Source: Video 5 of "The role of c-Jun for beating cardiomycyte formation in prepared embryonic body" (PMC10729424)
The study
The authors delete the c-Jun gene in mouse embryonic stem cells (C57-derived line) with CRISPR-Cas9, let the cells aggregate into embryoid bodies (EBs) in hanging drops (800 cells per 30 µl of differentiation medium), and ask what c-Jun does in early cardiac differentiation.

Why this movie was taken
It belongs to a co-culture series in which c-Jun-knockout cells carrying the red fluorescent protein mCherry, a label for knockout cells, were mixed with wild-type cells in different ratios. According to the caption, this EB is made of mCherry+ c-Jun-knockout cells, with no wild-type cells mentioned, at day 6 of differentiation. The supplied frames look like transmitted light, with no red signal visible. Single panel, one EB. The blue circle and cross appear to be a software overlay, not part of the sample. No clock, frame interval or scale bar is printed or stated; playback speed relative to real time is unknown.

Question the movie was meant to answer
What is the shape of this EB, and does any part of it move during the recording; if so, where and with what pattern in time?

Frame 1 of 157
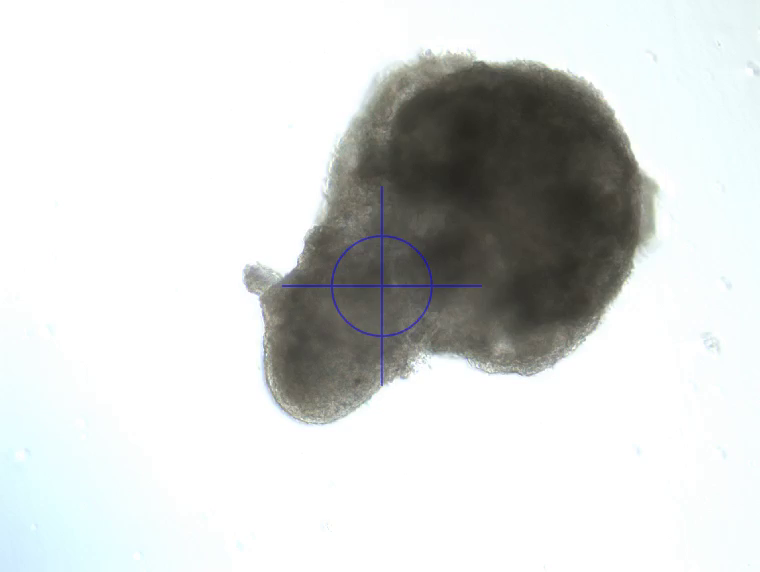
This embryoid body is a ball of differentiating mouse stem cells, here c-Jun-knockout cells according to the caption. In other embryoid bodies, an outer endoderm-like layer surrounds cells that become ectoderm and mesoderm, and some of that mesoderm goes on to form cardiomyocytes. Those cells assemble sarcomeres, fire spontaneously and couple through gap junctions, so each calcium rise shortens a whole patch at once. c-Jun is part of the AP-1 transcription factor, and the recording asks whether tissue lacking it contracts by day 6, which is around or slightly before the usual onset of beating in mouse embryoid bodies.

The aggregate has not stayed spherical. A large, rounded lobe joins a smaller one through a broad neck, and a short knob of cells projects from the smaller lobe. Uneven growth or the fusion of two aggregates could each give this shape. The large lobe blocks most of the light, so its tissue is thick and densely packed, perhaps with dying cells deep inside; its paler flank and the smaller lobe are thinner or looser. The smooth rim of the smaller lobe suggests a cohesive surface layer, probably epithelial. Cell identity cannot be read without markers, and a single frame cannot reveal contraction.

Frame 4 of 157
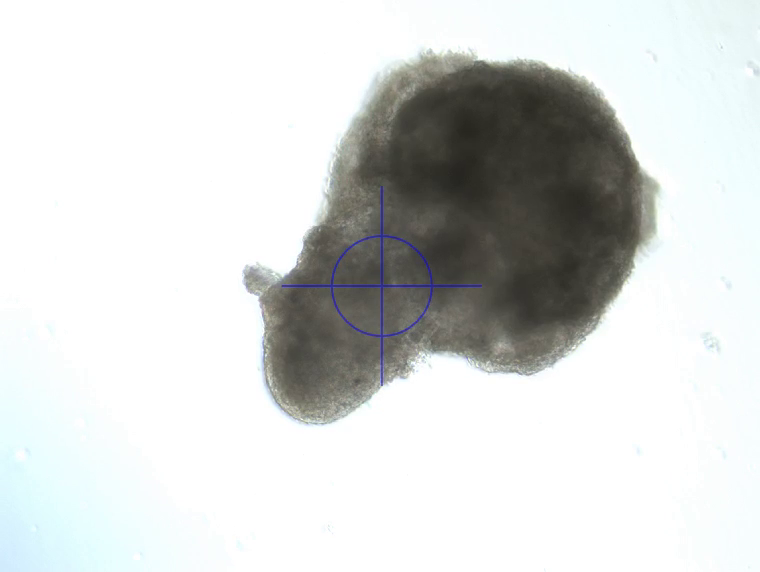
The embryoid body begins to change shape within these four frames. It holds still from frame 1 to 2; then by frame 4 the two lobes have been pushed slightly apart along the long axis, while the pale flank and the notch on the opposite side of the neck have drawn toward each other. The change is tiny, well under one percent of the aggregate's length, but the two lobes move in opposite directions, so the tissue is deforming and not simply drifting. Debris beside it keeps its place.

A band of cardiomyocytes shortening across the neck would do this: soft tissue keeps its volume, so squeezing the neck makes the aggregate longer. Only the outward half of a movement has appeared so far, and a contraction must also recoil, so a beat is not yet established. If it is one, the knockout cells have already built sarcomeres that can pull on their neighbours.

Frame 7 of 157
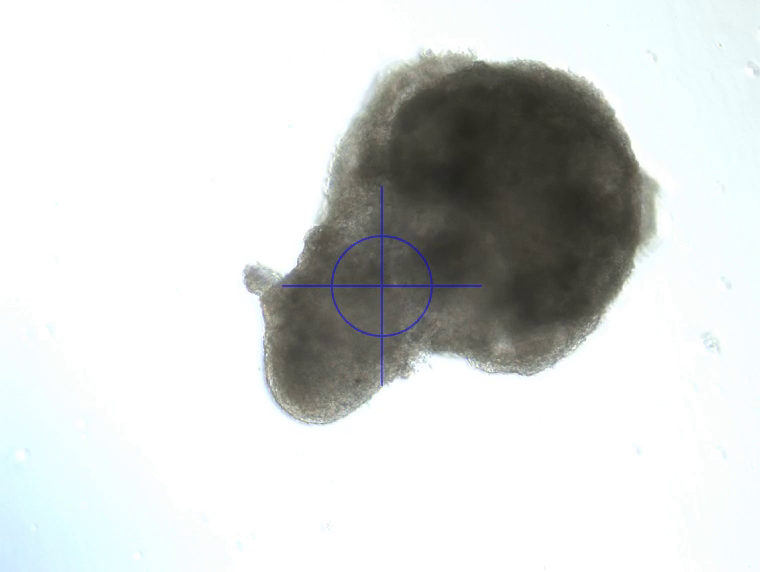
The embryoid body recoils after reaching its most deformed shape around frame 5, which makes the movement a contraction. By frame 7 the two lobes have come a little over halfway back toward each other, and the flank and neck notch have moved partly apart again. The far edge of the smaller lobe therefore really does settle inward here, but as part of relaxation: shortening across the neck had pushed that lobe outward.

The pull is quick, about three frames from rest to peak, and the release is slower. Cardiomyocytes behave this way because calcium released into the cytosol engages myosin rapidly, while relaxation waits for calcium to be pumped away and for the stretched tissue to spring back. The tissue on both sides of the neck moves together, so the contracting cells are well enough attached to deform the whole aggregate. One contraction does not yet show a rhythm, and without a marker the cell type is inferred from the movement alone.

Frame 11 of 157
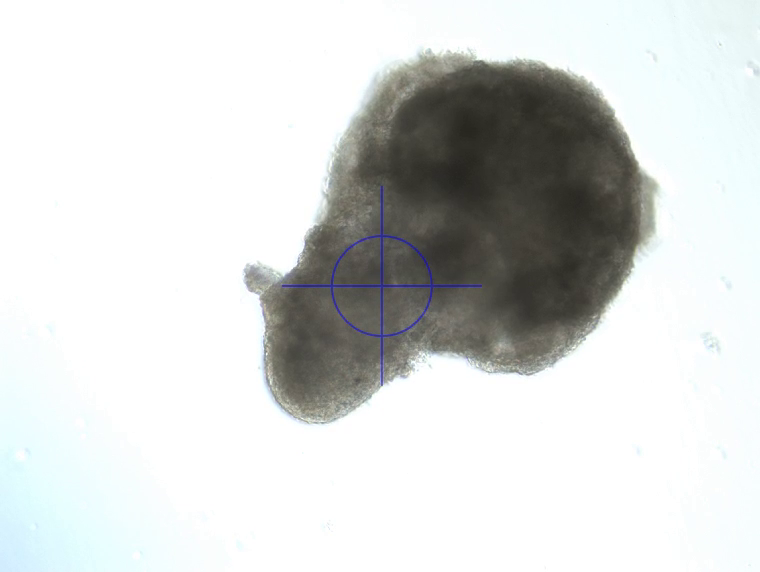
The embryoid body finishes relaxing between frames 7 and 11. The lobes return to their resting separation and the neck widens back to its resting breadth by about frame 10, after which the shape changes little. Relaxation from the peak at frame 5 has therefore taken about five frames, roughly twice as long as the shortening.

That asymmetry argues for muscle over passive rocking, since a loose aggregate pushed by the medium would shift as a whole and would not narrow at its neck and then slowly widen. The slow phase probably combines falling calcium in the cardiomyocytes with elastic recoil of the non-contracting tissue around them. The return to nearly the same outline also shows that the beat stretches the aggregate elastically and rearranges no cells. Whether the patch fires again, and how regularly, depends on a pacemaker rhythm that a single beat cannot reveal.

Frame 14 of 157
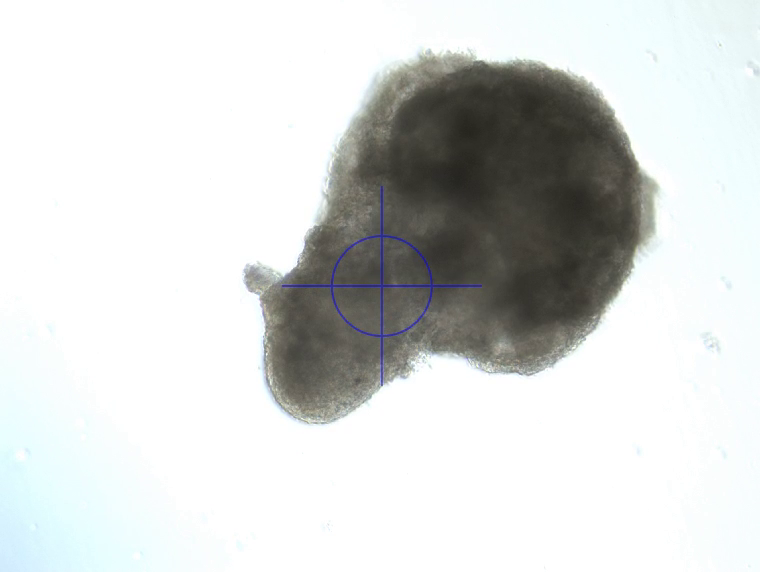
The embryoid body rests between contractions from frame 11 to 14. The lobes, neck, knob and outer flap hold the relaxed shape that the tissue regained by about frame 10, with only slight further settling. This is the mechanical counterpart of diastole: calcium in the cardiomyocytes has fallen, their sarcomeres are disengaged, and the surrounding tissue sits at its elastic resting length.

The flap and the knob are useful passive indicators because both are carried by the tissue beneath them. Their stillness here marks a pause in the contracting patch and is not evidence that the patch is absent, since the aggregate has already pulled and recoiled once. In young heart muscle elsewhere, the membrane drifts toward firing threshold during such a pause, so another beat would be expected if the cells pace themselves.

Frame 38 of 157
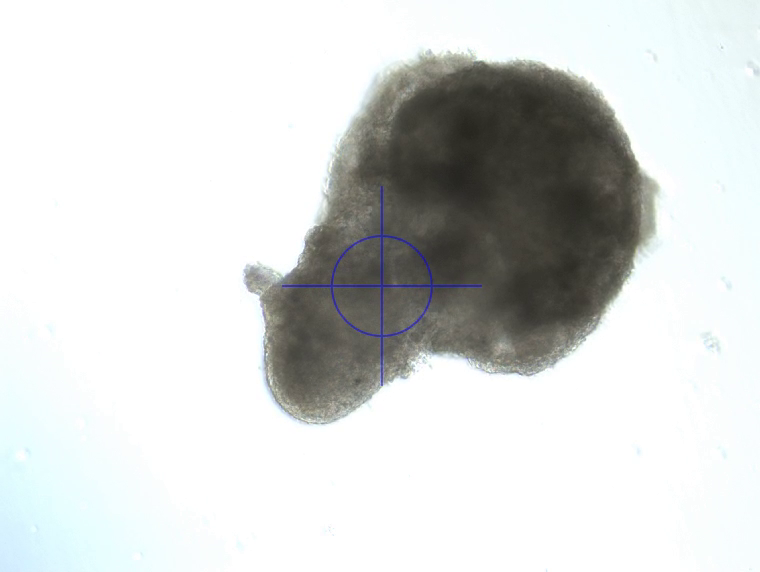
The knockout embryoid body beats twice more between frames 14 and 38, with peaks near frames 17 and 29. With the contraction at frame 5, this gives an interval of about 12 frames, so the tissue is beating rhythmically. Each time the flank and the neck notch draw together, the lobes are pushed apart, and the shape is back near rest six frames or so after the peak. Around frames 27 to 33 the whole aggregate also jitters slightly, but that shift is shared by both lobes and is separate from the beat.

A repeating, nearly constant interval points to spontaneous pacemaking by cardiomyocytes. Both lobes, the knob and the flap are displaced within about a frame of one another, as expected if the contracting cells are electrically coupled and the rest of the tissue is carried along mechanically. Cells lacking c-Jun, as the caption describes them, can therefore reach a contractile state by day 6. In other mouse embryoid bodies, beating starts at about days 6 to 7 (PMC5059139), so this is not obviously late.

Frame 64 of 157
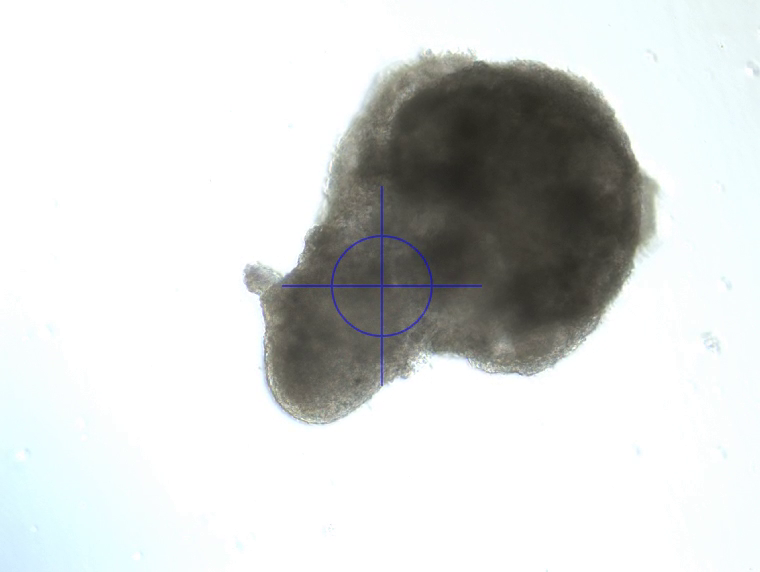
The knockout embryoid body keeps its rhythm, with contractions peaking near frames 42 and 55. The interval is 12 to 13 frames, as before, and the shape at frame 64 matches that at frame 38 because both fall in the resting phase, two cycles apart.

Averaged over beats, the strongest shortening lies where the pale flank meets the neck, at the edge of the dense lobe. The tissue there shortens by one to two percent, directed mainly across the neck. This is the likeliest site of the contracting cardiomyocytes, although the opaque core could hold more whose movement is hard to see. The smaller lobe swings outward and the rim of the large lobe shifts away from the neck, largely as passive loads. The unchanged amplitude suggests that the cells neither tire nor recruit new neighbours over these two beats, which fits calcium cycling that has reached a steady state.

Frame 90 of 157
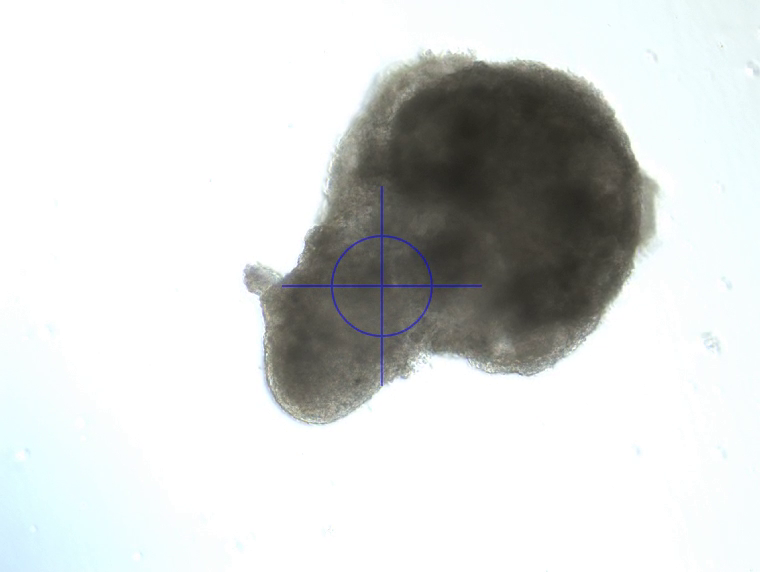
The knockout embryoid body beats twice more, peaking near frames 67 and 80, and is back at rest by frame 90. The beats still come every 12 to 13 frames and reach about the same size, so the rhythm remains steady more than halfway through the recording.

The aggregate lengthens by a little under half a percent at each peak, which is why the beat is easily lost by eye against the mass of non-contracting tissue. A small effective load-bearing patch would explain it: only cells joined firmly across the neck can squeeze it, and the bulky lobes absorb the strain. Weak force from immature sarcomeres would give the same result. The movement shows that working contractile machinery exists and is coordinated, but it cannot say how many cells are cardiomyocytes or how far their sarcomeres have matured.

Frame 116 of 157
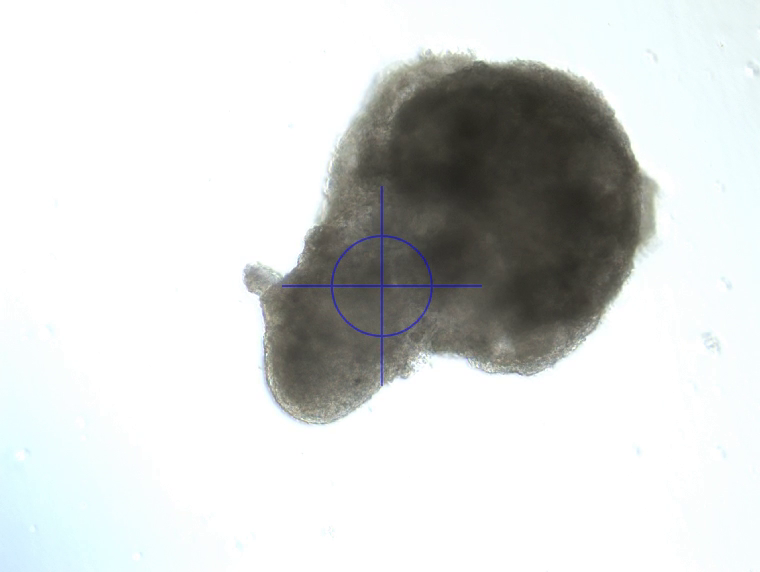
The knockout embryoid body contracts again near frames 93 and 106 and is resting at frame 116. The same pattern returns each time: the neck narrows, the lobes move apart, and recoil follows over about five frames. The dense masses beside the paler flank lie near the region of strongest shortening, so small changes of texture there are expected as the tissue around them is pulled.

The interval stays at 12 to 13 frames and the amplitude does not grow, so there is no sign of additional cells joining the beating patch. Such constancy suggests a single dominant pacemaker, or a group of cells so well coupled that they fire as one; several independent foci would probably produce mixed intervals. Nothing here measures voltage or calcium, so the source of the rhythm remains an inference from movement.

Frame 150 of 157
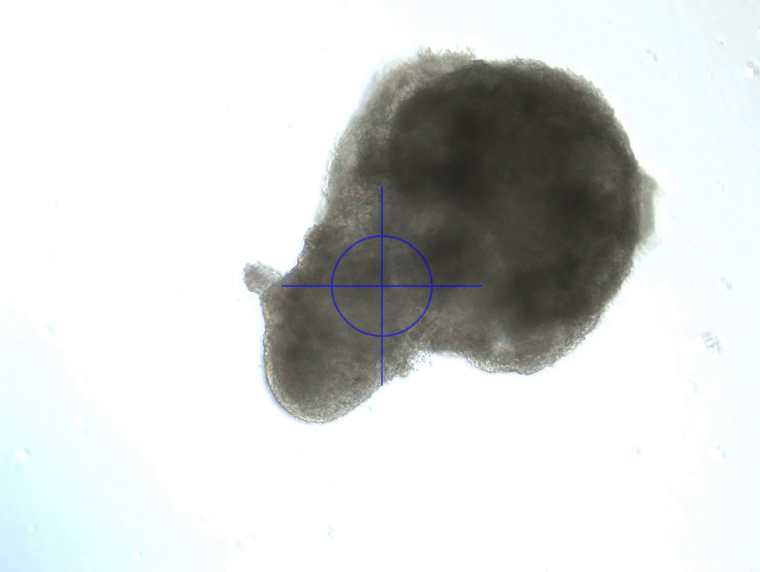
The knockout embryoid body beats three more times between frames 116 and 150, with peaks near frames 118, 131 and 144. That brings the count to twelve contractions since the start, with every interval 12 or 13 frames. The neck still narrows and the lobes still separate at each peak, without fading or strengthening. By frame 149 the tissue has nearly relaxed, and at frame 150 the whole aggregate shifts slightly as one body, a different movement from the beat.

Such regularity is what self-paced, coupled cardiomyocytes produce. It also makes a fluid disturbance an unlikely source, because nearby debris does not share the rhythm. Loss of c-Jun, taking the caption's identity for these cells, has therefore not prevented sarcomeres, calcium cycling and pacemaking from working together by day 6. Whether the beat is weaker, earlier or later than in matched wild-type tissue cannot be read from this aggregate alone.

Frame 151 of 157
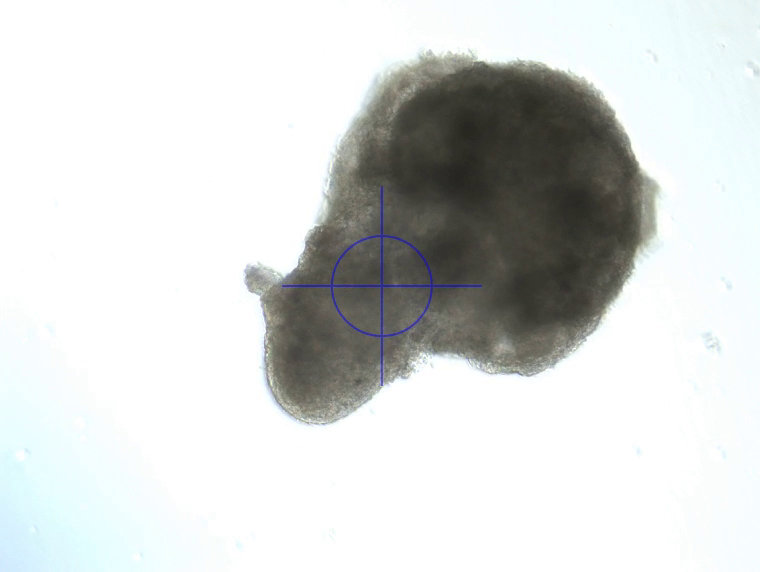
The knockout embryoid body is displaced as a whole between frames 150 and 151, and this is not one of its beats. Both lobes, the knob and the outer flap all move the same way together, by slightly more than half a percent of the large lobe's width, so the upper rim looks as if it edges inward while the opposite rim moves outward. In a beat the lobes separate and the neck narrows; here the neck and the spacing of the lobes scarcely change.

The timing also fits a disturbance better than a contraction, because the last beat peaked only seven frames earlier and the muscle is finishing its relaxation. The aggregate is probably rocking or sliding in the medium after a small knock. Debris beside it barely moves, so a shift of the whole field is unlikely; that debris may be stuck to the dish while the aggregate sits loosely above it.

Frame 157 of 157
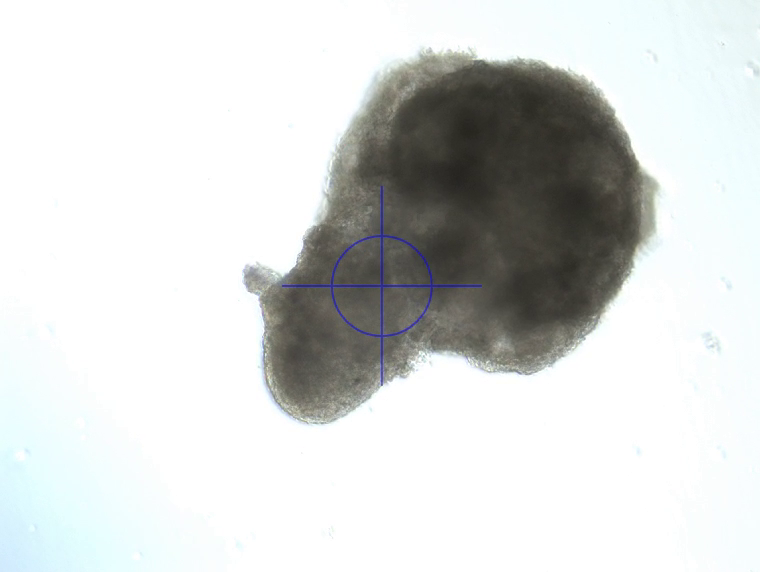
The knockout embryoid body contracts once more as the recording ends, its thirteenth beat. From frame 155 the lobes begin to move apart and the neck narrows, and at frame 157 the tissue is close to full contraction, about 13 frames after the previous peak. The movie therefore stops in a contracted state, before any recoil.

Before that beat, the whole aggregate rocks back and forth through about frame 155, with both lobes and the flap moving together. The beat arrives on schedule despite the rocking, so the disturbance neither reset the rhythm nor visibly triggered an extra contraction. This fits pacing from within the cardiomyocytes. The beat also keeps its usual form, squeezing across the neck and pushing the lobes apart. Losing c-Jun thus leaves regular contraction possible at day 6 in this aggregate, although its strength and timing relative to wild type remain unmeasured here.

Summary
This embryoid body, c-Jun-knockout according to the caption, beats rhythmically throughout the recording. It is a cohesive aggregate in which a large dense lobe joins a smaller, smooth-rimmed lobe through a broad neck, with a knob on the smaller lobe and a thin flap on the far side of the large one. Thirteen contractions peak near frames 5, 17, 29, 42, 55, 67, 80, 93, 106, 118, 131, 144 and 157. At each, the pale flank and the notch opposite draw together across the neck and the lobes are pushed apart, lengthening the aggregate by a little under half a percent. Shortening takes about three frames and relaxation about five or more, followed by a short rest. Coupled cardiomyocytes, firing spontaneously and contracting as calcium rises, are the likeliest cause, though no marker identifies them here. Around frames 150–155 the whole aggregate also rocks as one body, without disturbing the rhythm.

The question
Answered for shape and movement. The EB is two unequal lobes joined by a neck, and its resting shape does not change. It moves in a regular cycle of 12 to 13 frames with steady amplitude; seconds cannot be given because the frame interval is unknown. Shortening is strongest where the pale flank meets the neck, one to two percent locally, and the lobes, knob and flap follow almost together. Debris does not share the rhythm. In this aggregate, lack of c-Jun has not prevented organised contraction by day 6. The movie cannot show whether c-Jun loss changes the timing or strength of beating. The paper's wild-type movie shows no such cycle, but its EB is round and its day is not stated, so it is not a matched control.

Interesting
1. The rhythm is very regular for such young tissue: intervals vary by only a frame. In other mouse embryoid bodies, beating begins around days 6 to 7 as sarcomeres assemble (PMC5059139). One dominant pacemaker, or tightly coupled cells, could explain it. Confidence is high in the rhythm, moderate in heart muscle as its source. Calcium imaging would show where each beat starts, and a myosin inhibitor should stop the movement while sparing the calcium spikes.

2. The beat seems centred on the junction of flank and neck. The paper's other knockout EB also beats, in its bulging portion, and both mixed EBs beat and have outgrowths. Perhaps cardiac mesoderm gathers in or beside outgrowths, or thin tissue simply moves more easily; confidence is low. Sections stained for cardiac troponin T, with a count of beating lobed and unlobed EBs of both genotypes, would separate these.

3. The late rocking moves all regions together, unlike the beat. A knock near the end of recording is probable, since the wild-type EB jolts similarly late in its movie. Confidence is high that it is not contraction, moderate on the cause. Recording with free and fixed beads beside the EB would show whether the dish or the medium moved.

